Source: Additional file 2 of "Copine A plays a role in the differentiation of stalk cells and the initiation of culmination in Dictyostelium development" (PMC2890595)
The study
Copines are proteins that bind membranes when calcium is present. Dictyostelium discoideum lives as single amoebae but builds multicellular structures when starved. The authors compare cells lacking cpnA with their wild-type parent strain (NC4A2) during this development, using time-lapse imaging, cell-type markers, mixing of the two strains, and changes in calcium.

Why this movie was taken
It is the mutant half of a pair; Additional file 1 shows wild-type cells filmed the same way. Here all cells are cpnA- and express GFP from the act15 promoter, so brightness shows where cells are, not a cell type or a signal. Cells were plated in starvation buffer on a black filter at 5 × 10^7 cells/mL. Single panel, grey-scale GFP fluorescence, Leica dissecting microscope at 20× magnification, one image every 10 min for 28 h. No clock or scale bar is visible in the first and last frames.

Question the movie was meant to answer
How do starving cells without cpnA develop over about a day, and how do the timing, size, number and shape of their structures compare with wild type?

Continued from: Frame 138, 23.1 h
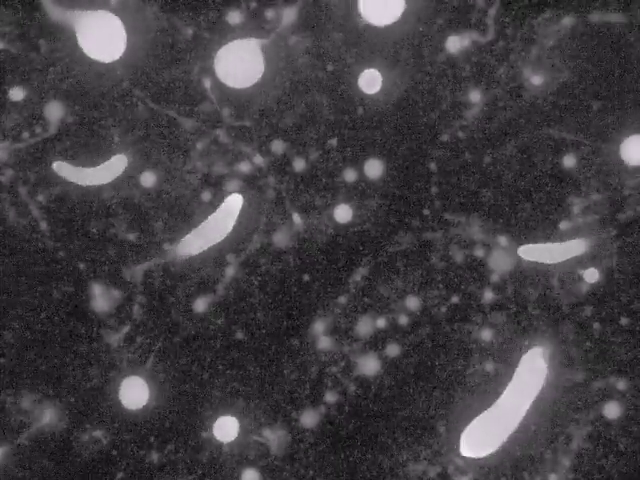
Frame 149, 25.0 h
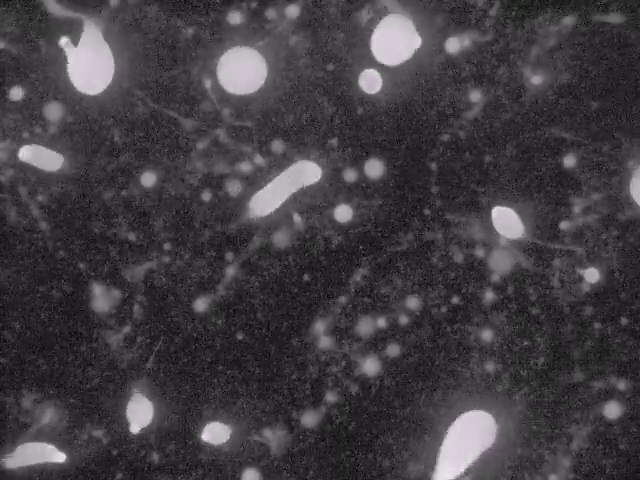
The cpnA- structures keep switching between crawling and compact forms, and several rounded ones now make side-pointing tips. The three bodies that had rounded up go different ways. The teardrop left by the V shows a notch at 24.6 h and a thin, knobbed finger beside its old tail by 25.0 h. The neighbouring teardrop loses its tail and stays a ball, and the slug at the field edge loses its ball shape and slides almost out of view. Another large ball, which has moved into the field, gains a small nipple. These could be upright tips bending over or, for the finger, a new organiser near the rear. Two smaller balls also become pointed, supporting my suggestion that some were upright.

The largest slug narrows at its front again by 23.4 h; its rear then draws in, leaving a teardrop that is exiting the field. The middle slug pauses and shortens until 23.8 h, then its tip surges ahead and turns. Two smaller slugs draw in their rears, brightening as they thicken.

No stalk or lifted spore mass is evident by 25 h. Viewing angle is unlikely to be hiding them, because wild-type stalks show plainly from the same viewpoint.

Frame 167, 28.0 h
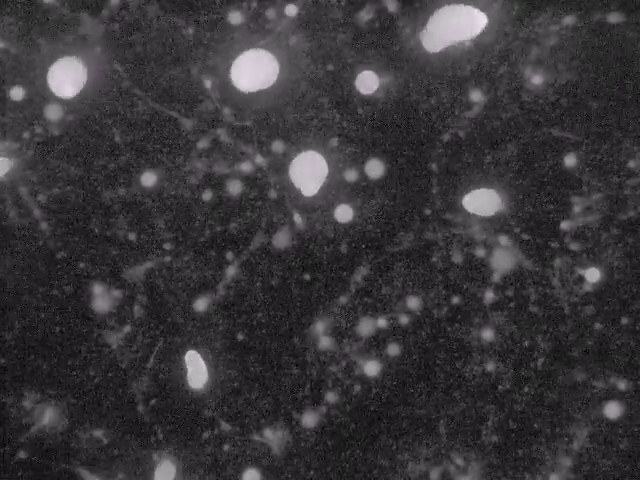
At 28 h the cpnA- structures still switch between rounding and crawling, with no visible stalk or lifted spore mass. The large ball's nipple grows into a knobbed finger by 25.5 h, swings, then leads a broad slug as the body tapers in behind it. One small pointed ball does the same within an hour, then shortens again; its neighbour crawls out of the field. These repeats support tips organising renewed migration.

Others go the opposite way. The middle slug rounds by 26.0 h and shows a nipple by 28.0 h. The teardrop loses both finger and tail and is a ball by 27.5 h, so my suggested new organiser did not take lasting control.

Tips therefore form and lead without copine A, but culmination fails within the film. In the paired wild-type movie, the first stalks appear at about 18.5 h, roughly 8 h after slugs form, and by 28 h stalked spore heads fill the field. Here about 14 h of slug life yields none, more than the earlier lag explains. This matches reports that cpnA- cells aggregate late and arrest as slugs (PMC6679068), though 28 h cannot exclude a still longer delay.

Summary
Starving cpnA- amoebae went from a lawn to migrating slugs in about 14 h, but no fruiting body was visible by 28 h. Ubiquitous GFP reports where cells are, so signalling and fate are inferred from other Dictyostelium work. The lawn evened out without aggregating until about 4 h. Cells then drained into local centres, probably following relayed cAMP, and troughs separated the masses by 6.7 h. Masses drew in short streams and fused, and some opened into rings (8.3 h). They compacted into mounds by 11.8 h, probably through adhesion and contraction.

Tips appeared from about 12.8 h and led cells away as slugs by 14.3 h; one aggregate tipped only at about 19.5 h. Some slugs crossed without fusing; others probably merged or absorbed small aggregates. From 17 to 18 h many rounded up, but several later pushed out tips and crawled again, repeatedly until 28 h. At the end, compact bodies, some pointed, lay among small round aggregates, with no visible stalk or raised spore mass.

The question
Set beside the wild-type movie, this one answers most of it. Timing: the mutant lawn breaks up about 2 h late; tips come about 4 h late (12.8 against about 9 h) and slugs about 3 h late (14 against about 11 h). Wild-type stalks appear at about 18.5 h and stalked heads fill the field by 28 h, whereas the mutant makes none, although stalks show plainly from this viewpoint. Number and size: there are about half as many mounds per field (28 to 29 against 54 to 59), and slugs are about 1.5 times as wide at the median. Shape: many wild-type mounds break into several tipped masses that become thin slugs, whereas most mutant mounds form one tip and one thick slug. Copine A is thus not required for aggregation, tips or slug movement, but it affects their timing and scale, and culmination needs it or is greatly delayed without it. This agrees with reports of late aggregation, large slugs and slug arrest (PMC6679068). There is one field per strain and no scale bar, and 28 h cannot separate arrest from a very long delay.

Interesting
1. Rounding was reversible: balls regrew or lowered tips and migrated (18.9 to 21.4 h, and after 25 h). One wild-type ball also put out a side-pointing tip and moved (20 to 21 h), so reversal itself may be normal and what fails is commitment to a stalk. I am confident of the reversals, but not of the cause. Side-view imaging with prestalk, prespore and stalk reporters, plus calcium manipulation and cpnA rescue, would test it.

2. Some aggregates hollowed into rings (8.1 to 9.4 h); one broke into clumps, another closed. Wild type shows only one faint loop. Rotating cAMP waves or altered adhesion could cause this; cpnA- cells do stick more strongly to surfaces (PMC6679068). The rings are clear, but a link to copine A needs more fields. Fast imaging of sparsely labelled cells with a cAMP reporter, in both strains, would test it.

3. Contacting slugs sometimes crossed intact (16.4 h) and sometimes probably fused (18.2 h, 23.1 h); one took in a small tipped aggregate and kept a single tip (17.4 h). Sheath integrity or competition between tips might decide, and such mergers could help make mutant slugs large. I am moderately sure of fusion, since bright GFP hides boundaries. Colliding differently labelled slugs, with sheath staining, would test it.

